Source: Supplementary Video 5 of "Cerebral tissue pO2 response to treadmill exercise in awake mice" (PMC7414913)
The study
The authors use two-photon microscopy and Doppler OCT through a thinned-skull window over the left barrel cortex of awake, head-fixed, trained male C57BL/6 mice (8 weeks old) to study brain blood flow and tissue oxygen at rest and at three treadmill speeds.

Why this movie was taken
It is one of four example line-scan movies (Videos 3-6) from capillaries (under 10 µm wide) at the fastest speed, 15 m/min. Plasma is labelled with FITC-dextran (2 MDa) and looks bright; unlabelled red blood cells look dark. Each frame is a space-time image, not a picture of tissue: one axis is position along a straight line (about 20 µm, 100 points), the other is time. Lines were scanned at 800 Hz and cut into 250 ms segments of 200 lines. Videos 3-6 include scans along and across capillaries; which this one is is not stated, but the slanted streaks crossing the full width suggest along, with time running vertically. No scale bar or clock; playback interval not stated.

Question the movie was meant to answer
How steady is the line-scan signal from a capillary while the mouse runs, and can red cell passage be read from it?

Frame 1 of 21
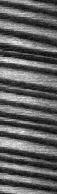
Red cells are travelling in single file through a cortical capillary under 10 µm wide, separated by plasma that carries FITC-dextran. The 2 MDa dextran is too large to cross the intact blood-brain barrier or enter cells, so each red cell shows as a dark gap in bright plasma. In capillaries generally, red cells deform to fit the lumen and release oxygen across the thin wall, so their number per second and their speed help set local oxygen supply. Running activates barrel cortex, and arteriole and pericyte tone can then change this flow. The movie tests whether such traffic can be read while the mouse runs at 15 m/min.

Flow is brisk and in one direction: every dark streak slants the same way and crosses the whole line. If the scan lies along the vessel with time running downward, about 16 cells pass in 250 ms, near 65 per second. Speed is not quite constant. The first three cells take about 15-17 ms to cover some 20 µm (about 1.3 mm/s), then most take 12-13 ms (about 1.6 mm/s), so the flow quickens within about 60 ms. That could be part of a heartbeat pulse, but one rise cannot show it. Spacing varies more: two cells run almost nose to tail with only a sliver of plasma between them, while wider gaps separate others, probably because cells enter unevenly at upstream branches. The streaks stay continuous, so motion is not hiding cell passage here.

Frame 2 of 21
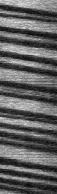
The capillary carries red cells in single file in the same direction and at about the same rate, roughly 16 cells in this 250 ms or near 65 per second. The cell just entering as the previous segment ended is not seen leaving here, so the two segments do not join end to end and an unknown time separates them.

Speed now visibly rises and falls. The first cells cross in about 10 ms (near 2 mm/s), slow to about 12 ms around 85-90 ms, quicken to 11 ms, then slow again to about 12.5 ms around 190 ms. Two slow phases about 100 ms apart suggest a pulse near 10 per second. Heart-linked signals in head-fixed mice vary between 7 and 13 Hz (PMC6893036), so the heartbeat is a plausible cause.

Grouping differs too: cells come in pairs and in a tight train of three or so, separated by stretches of plasma up to about 24 ms long. These swings in spacing are much larger than the swings in speed, so they probably reflect how cells entered upstream rather than the pulse. Within the closest groups the plasma slivers lose contrast, perhaps through slight tissue motion, so counts there are less certain.

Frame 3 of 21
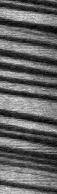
The capillary passes slightly fewer red cells, about 14-15 in this 250 ms or near 58 per second, in the same direction. Two or three cells lie within counting error, so this is not evidence of vessel constriction.

Speed again rises and falls. Cells take about 13 ms (near 1.5 mm/s) around 70 ms, about 10.5 ms (near 1.9 mm/s) around 120 ms, then 13 ms again around 150-170 ms. The rhythm, with slow phases some 80 ms apart, again fits a heartbeat pulse reaching the capillary, though stride-linked motion is not excluded.

Spacing varies more than speed. In the first half, five cells follow one another at fairly even 16-20 ms intervals, then a plasma gap of nearly 30 ms opens. Later, three cells pass only about 8 ms apart, followed by another gap of about 27 ms. Regular and close traffic thus alternate, probably as chance spacing set upstream. The tight trio is smeared with poor plasma contrast, possibly from slight tissue motion, but passage remains readable.

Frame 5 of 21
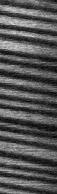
The capillary slows markedly and then recovers its usual speed. In the earlier segment of this interval, a crowded, low-contrast train of about three cells takes about 15-16 ms to cross (near 1.3 mm/s), while the cells entering in the first 70 ms take about 12 ms and later ones 12-13 ms. The plasma between these slow cells is dim. Within about 50 ms the streaks return to their usual slant, so this is a brief slowing, not a stall. A strong heartbeat trough, a momentary resistance ahead of the train, or tissue sliding along the line could all cause it. A plasma gap of about 30 ms or more comes near the end.

In the current segment about 17 cells cross in 250 ms (near 68 per second), mostly 10-20 ms apart with no long gap. Speed swings more gently, from about 11 ms per crossing (near 1.9 mm/s) early on to 12.5 ms around 100 ms and 13 ms around 195 ms, again two slow phases about 100 ms apart. The higher count therefore comes from filled gaps, not faster flow. With shorter gaps, oxygen is probably delivered more steadily, though tissue would smooth such brief differences.

The plasma also looks dimmer late in the segment, perhaps from closer cells or a slight focus shift during running, but individual passages remain readable.

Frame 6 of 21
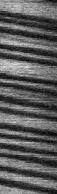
Red cells arrive in loose pairs separated by plasma, about 15 in 250 ms or near 60 per second. The segment opens with a plasma gap of roughly 25 ms, then two cells only about 8 ms apart, whose dark streaks nearly merge downstream. Two more pairs follow, about 12 ms apart within each pair, with another gap of about 26 ms between them. Later cells are more regular, mostly 12-20 ms apart.

The capillary's speed pulses through this traffic. Cells cross in about 10.5 ms (near 1.9 mm/s) around 90 ms, slow to 13 ms (near 1.5 mm/s) around 130 ms, quicken again to about 10 ms around 185 ms, and slow to 13 ms by the end. The slower last two cells therefore belong to a repeating swing of about 90-100 ms, not to reading error. A heartbeat pulse is the likeliest cause.

The swings are too small to make the gaps and pairs, which again probably reflect uneven cell entry upstream. The streaks stay continuous and the plasma gaps mostly clear, so passage remains readable.

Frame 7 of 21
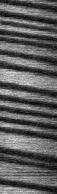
The capillary passes about 15 red cells in 250 ms, near 60 per second, but the traffic thins within the segment. Six or seven cells cross in the first third, some only 9-13 ms apart. After a plasma gap of about 26 ms, five cells follow at an even 13-16 ms. Only a close pair and one lone cell then enter, with gaps of about 28-29 ms around the pair.

Speed swings at the same time. Cells cross in about 11 ms (near 1.8 mm/s) at first, slow to 13 ms (near 1.5 mm/s) around 90 ms, return to 11 ms around 155 ms, and slow to 13 ms again around 205 ms. The slow phases are about 110 ms apart, as a heartbeat pulse would give. The even five-cell run spans slow and fast crossings alike, so the pulse does not by itself set the spacing. Gaps this long probably come from uneven entry of cells upstream.

Faint bands in the last long gap run straight across without the cells' slant, so they are probably slight motion or scan noise, not cells. The pair's second cell is faint but still countable.

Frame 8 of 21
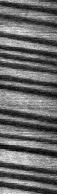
The capillary passes about 15 red cells in 250 ms, near 60 per second. They come in loose groups, including three cells 10-12 ms apart and a closing trio at 12-13 ms. One plasma gap of about 33 ms separates neighbouring red cells mid-segment.

Cells on both sides of that gap cross in about 12 ms (near 1.7 mm/s), so there is no sign of a stall. The gap is probably a cell-poor slug of plasma that travelled with the flow, leaving about 55 µm between cells against an average near 28 µm. Just behind it the cells are at the slow point of the segment, about 12.5 ms, and some 50 ms later they cross in about 10 ms (near 2 mm/s), a swing like a heartbeat pulse.

The slug is not empty. Late in it, a thin, faint streak slants like the cells and crosses the whole line in about 10 ms, so something small or out of focus is carried by the plasma. A platelet, which also excludes dextran, or a red cell edge-on or out of focus would fit. Farther back, one red cell leaves a thinner streak than the dark, broad one behind it, perhaps from a different orientation or deformation. Both remain countable.

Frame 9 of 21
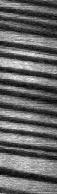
The capillary passes about 15-16 red cells in 250 ms, just over 60 per second, with a changing pattern. A crowded trio 10-12 ms apart passes first, and then, after a plasma gap of about 20 ms, nine cells follow at fairly even 13-19 ms intervals. This is one of the longer regular runs so far. It ends with a pair only about 9 ms apart, then a single cell with plasma gaps of roughly 22-29 ms on either side.

Speed swings gently beneath this. Cells cross in about 11 ms (near 1.8 mm/s) at first, slow to nearly 13 ms around 130 ms, and quicken to 10 ms (near 2 mm/s) around 190 ms. The isolated cell then takes about 12 ms, some 90 ms after the earlier slow point, so its slowing probably belongs to the same heartbeat-like rhythm. The regular run continues through both slow and fast phases, so spacing is not set by the pulse alone and probably reflects entry upstream.

Plasma within the early trio is dim, perhaps from crowding or slight motion, making those cells the least certain to count.

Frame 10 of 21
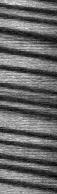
The capillary now carries fewer red cells, about 13-14 in 250 ms or near 54 per second, the lowest count so far. The thinning comes mainly from one stretch in the first half, where four cells follow one another at about 22-25 ms intervals. A pair then passes about 12 ms apart, a plasma gap of about 29 ms follows, and the last five cells are fairly even at 13-19 ms.

Most cells cross in about 10-12 ms (roughly 1.7-2 mm/s), no slower than in fuller segments, so the capillary has become poorer in cells rather than slower, probably through uneven upstream entry. Oxygen delivery may dip briefly, but a drop of two cells is too small to indicate constriction.

Speed still swings. The first cells cross in about 10 ms, the third and fourth in about 12-13 ms around 60 ms, and later cells in 10-11 ms until a slower end near 12 ms. The dip resembles the heartbeat-like slow phases seen before, though straight bands just behind the third cell suggest slight tissue motion or scan noise, so its own speed is less certain. All these passages remain countable.

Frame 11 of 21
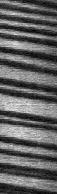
The capillary passes about 15 red cells in 250 ms, near 60 per second. The segment opens with five closely following cells 12-14 ms apart. Spacing then loosens into two pairs, about 12 and 10 ms apart, with plasma gaps of roughly 24-28 ms behind them.

Speed dips once, clearly. The opening train crosses in about 10-11 ms (near 1.9 mm/s), the two cells behind it slow to 13-14 ms (near 1.5 mm/s) around 90 ms, and from about 130 ms onward cells cross in about 11 ms again. The two slowed cells are dark and well separated, so the dip is readable rather than a product of blur. It could be a heartbeat trough, but no second one follows in this segment.

In the closer pair, a thin sliver of bright plasma persists between the cells along the line, so both move at nearly the same speed and keep their spacing. Near the end, one dark streak is almost twice the usual breadth, with a slightly paler interior. It is probably two cells nose to tail with their plasma gap unresolved, though one elongated cell or slight tissue motion could look similar. The count is therefore 15 or 16.

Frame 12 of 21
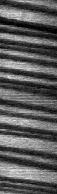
The capillary carries its heaviest red cell traffic so far, about 17-18 cells in 250 ms or near 70 per second. The extra cells come as tight pairs: two pairs in the first half, one later and one at the end, each only about 7-8 ms apart. Plasma gaps persist, the longest about 26-28 ms, so traffic is denser but not more even.

Speed is in its usual range. The first two cells cross in about 13-14 ms, those in the middle in about 11 ms (near 1.8 mm/s), with shallow slow phases near 12.5 ms around 125 ms and 205 ms and a faster one near 10.5 ms between. The slow phases, about 80 ms apart, again look like a heartbeat pulse. The rise in count therefore reflects more cells per length of vessel, not faster flow, and chance variation in how cells enter upstream could produce it.

Within the later pair, the plasma sliver is clear where the cells enter the line but fades downstream. The rear cell may be closing on the front one. However, the second early pair also blurs downstream, so weaker focus or local vessel shape there is as likely. Straight bands behind that early pair suggest slight motion or scan noise, making its second cell the least certain to count.

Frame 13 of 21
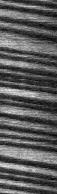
The capillary is heavily loaded with red cells, about 18-19 in 250 ms or near 74 per second, the highest count so far. Traffic is also more continuous: after one plasma gap of about 26 ms early on, about a dozen cells follow with no gap beyond roughly 16 ms, and the next gap is only about 20 ms. Pairs 8-10 ms apart remain within this run.

Cells cross in about 13 ms around 45 ms, just ahead of the early gap, but during the long run they take about 10-11.5 ms (roughly 1.7-2 mm/s). Speeds this high occur in sparse segments too, so closer packing explains most of the high count, with slightly faster flow adding to it. A second high count beside the last one may be chance or a brief shift in how an upstream branch divides its cells. Because the time between segments is unknown, it cannot be read as one sustained rise or as a response to running.

Mid-segment, a crowded trio has dim plasma between its cells. Its broad middle streak could be two unresolved cells, making that count the least certain.

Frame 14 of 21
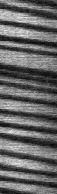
The capillary passes about 15 red cells in 250 ms, near 60 per second, and its speed swings more clearly than in most segments. Early cells take up to 14 ms to cross (near 1.4 mm/s), those around 60 ms only about 10 ms (near 2 mm/s), then crossings slow to 12 ms around 90 ms, quicken to 10 ms around 150 ms, and slow to 13 ms around 195 ms. Slow phases about 100 ms apart are what a heartbeat pulse arriving in the capillary would produce. The steeper and shallower streaks are both sharp, so blur is not making the difference.

Traffic opens sparsely, with cells about 20-22 ms apart, then a pair about 11 ms apart and a plasma gap of about 26 ms. A tight trio follows at roughly 8 and 12 ms, with dim plasma between its first two cells. From its third cell onward, nine cells keep a fairly regular 14-21 ms spacing, so this half delivers cells more evenly, without pairs.

That even run spans both a fast and a slow phase, so spacing is governed mainly by how cells entered upstream. The lower count than in the dense segments comes from fewer cells per length of vessel, as mean speed is no lower. Passage remains readable throughout.

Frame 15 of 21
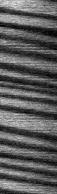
The capillary passes about 15 red cells in 250 ms, near 60 per second. Spacing starts loose, mostly 14-19 ms, then tightens to four cells about 8-16 ms apart. A plasma gap of about 27 ms follows, and the last six cells run fairly evenly at 13-19 ms.

The first cell behind that gap takes about 14 ms to cross (near 1.4 mm/s), and its streak is visibly steeper than its neighbours'. The next takes about 12 ms and later ones 10-12 ms, so the slowing is brief. It is also the second of the segment: around 50-90 ms, crossings also lengthen to about 14 ms, and between the two slow phases they shorten to about 10-11 ms (near 1.9 mm/s). Two dips about 100 ms apart fit a heartbeat pulse better than a chance event in one cell, and sustained constriction would not reverse so quickly.

The earlier dip is less certain, since the third and fourth cells are pale and crossed by straight bands, probably slight motion or scan noise, although both remain countable.

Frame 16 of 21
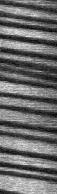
The capillary passes about 15-16 red cells in 250 ms, just over 60 per second. Early traffic is fairly close, with cells 11-18 ms apart, and it tightens into a trio about 9-14 ms apart. Spacing then loosens, as plasma gaps near 21 ms alternate with closer followers and the longest gap, about 24 ms, comes only at the end.

Speed dips once. Early cells cross in about 10 ms (near 2 mm/s), the first two cells of the trio in about 13-14 ms (near 1.5 mm/s), and later ones mostly in 10-11.5 ms. The dip passes within about 50 ms, like one trough of a heartbeat pulse, but dim plasma in the trio makes those slopes less certain. The looser spacing later comes at normal speed, so it again fits uneven upstream entry.

In the pair just before the last gap, about 10 ms apart, a bright sliver of plasma persists along the whole line, so both cells move at nearly the same speed. The trio's middle cell, by contrast, is pale and its plasma dim, perhaps from crowding or slight motion, so it is the least certain to count.

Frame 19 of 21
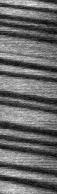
The capillary carries about 16 red cells in each of the first two segments of this interval, near 64 per second, and only about 13-14 in the current 250 ms, near 54 per second and level with the lowest count so far. Here a trio 9-12 ms apart is followed by a gap of about 36 ms between red cells, the longest yet, and three later gaps reach 24-29 ms between pairs and small groups.

Speed in the sparse segment is the same as in the fuller ones, about 10-12 ms per crossing (roughly 1.7-2 mm/s), so fewer cells per length of vessel, not slower flow, explain the drop. In the first two segments speed swings as before, from about 10 ms to 13 ms, with the slow phase around 155 ms in one and 100 ms in the next. The swing is weaker in the current segment until its last complete, broad streak, which takes about 15 ms.

Within the longest gap, a thin, faint streak slants like the cells and crosses in about 10 ms, so something is probably moving with the plasma, unlike the straight bands of motion or scan noise. It could be a platelet, which is small and also excludes dextran, or a red cell edge-on or out of focus. The count is uncertain by one.

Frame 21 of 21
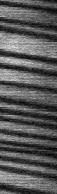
The capillary carries about 14 red cells (near 56 per second) in the first segment of this interval and 15-16, just over 60 per second, in the last. In the last, a plasma gap of about 32 ms comes early, but from the seventh cell onward, about halfway through, eight enter mostly 9-16 ms apart. Speed swings between about 10 and 13 ms per crossing in both (roughly 1.5-2 mm/s), and the crowded stretch includes the fastest phase, so faster flow adds a little to closer packing. In the closest pair, about 8 ms apart, a sliver of plasma persists, so both remain countable.

Across the movie, 13-14 to 18-19 cells pass per segment, about 54 to 74 per second, at a mean speed near 1.75 mm/s. Speed rises and falls by about 10% on either side of its mean, 10-11 times a second, probably with the heartbeat, which spans 7-13 Hz in other head-fixed mice (PMC6893036). Intervals between cells vary by about a third, far more than speed, and the spread in counts is no larger than such independent intervals would give. Uneven upstream entry probably explains most of that variation.

A cell leaving as the last segment opens has no matching entry at the previous segment's end. Segments throughout fail to join end to end, so no trend between them can be read, and without rest segments the movie cannot show what running changed.

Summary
The capillary carries red cells in single file through plasma labelled with FITC-dextran, supplying oxygen to the barrel cortex as the mouse runs. Throughout, cells travel in one direction. If the line lies along the vessel, most cross about 20 µm in 10-13 ms (1.5-2 mm/s), with a median near 1.75 mm/s. That resembles resting arteriole-side capillaries in awake mouse cortex, about 1.9 mm/s, more than venule-side ones, about 0.6 mm/s (PMC6636997), but running may also have raised it.

About 16 cells pass in frame 1 (near 65 per second), 13-14 in frame 10, 18-19 in frame 13, about 15 in frame 14, 13-14 in frame 19 and 15-16 in frame 21. Speed pulses by about 10% on either side of its mean, 10-11 times a second. Spacing varies more, by about a third, so the count depends mainly on cells per length of vessel, probably because upstream branches divide cells unevenly.

The 21 segments total 5.25 s of scanning but do not join end to end, so elapsed time and slow trends are unknown.

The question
The movie clearly shows that red cell passage can be read in this capillary during running, and largely answers how steady the signal is within a segment. Slanted dark streaks remain traceable in every segment, direction never changes, and counts stay between about 54 and 74 per second. Their spread is no larger than independent cell-to-cell intervals would give. The signal is good enough to reveal a small speed pulse.

Reading is weaker where plasma between close cells dims (frame 6, first pair; frame 14, early trio) or straight bands suggest motion or scan noise (frame 10, behind the third cell). These usually change a count by one. Absolute speed also depends on the line length and on the scanner's own sweep (PMC6610068). One example capillary, without rest segments or continuity, cannot show longer-term stability or an effect of running.

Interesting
1. Red cell speed rises and falls about every 95 ms, with two slow phases about 100 ms apart in frames 2, 5, 14 and 15. The rhythm is clear; the heartbeat is the probable cause, since it spans 7-13 Hz in head-fixed mice (PMC6893036). Another capillary scanned along its length in the same study (Video 3) shows a similar rhythm. Vessels scanned across (Videos 4 and 6) shift sideways by only about half a micrometre; motion that small along this line would give under a third of the speed swing, though motion along this vessel was not measured. ECG and stride recordings beside the scan, at rest and running, would decide.

2. In frame 4 a crowded train of about three cells slows to about 15-16 ms per crossing, near 1.3 mm/s, and the flow recovers within some 50 ms. It is the slowest spell in the movie. A deep pulse trough, brief resistance downstream or tissue sliding along the line could each explain it. Scanning two sites along the vessel with a reference structure in view would separate them.

3. Thin, faint, slanted streaks cross long plasma gaps in frames 8 and 19, each taking about 10 ms. Something probably moved with the flow; a platelet is possible, but so is an edge-on or out-of-focus red cell. My confidence in a platelet is low. Labelled anti-GPIb antibody in a second channel could test it.

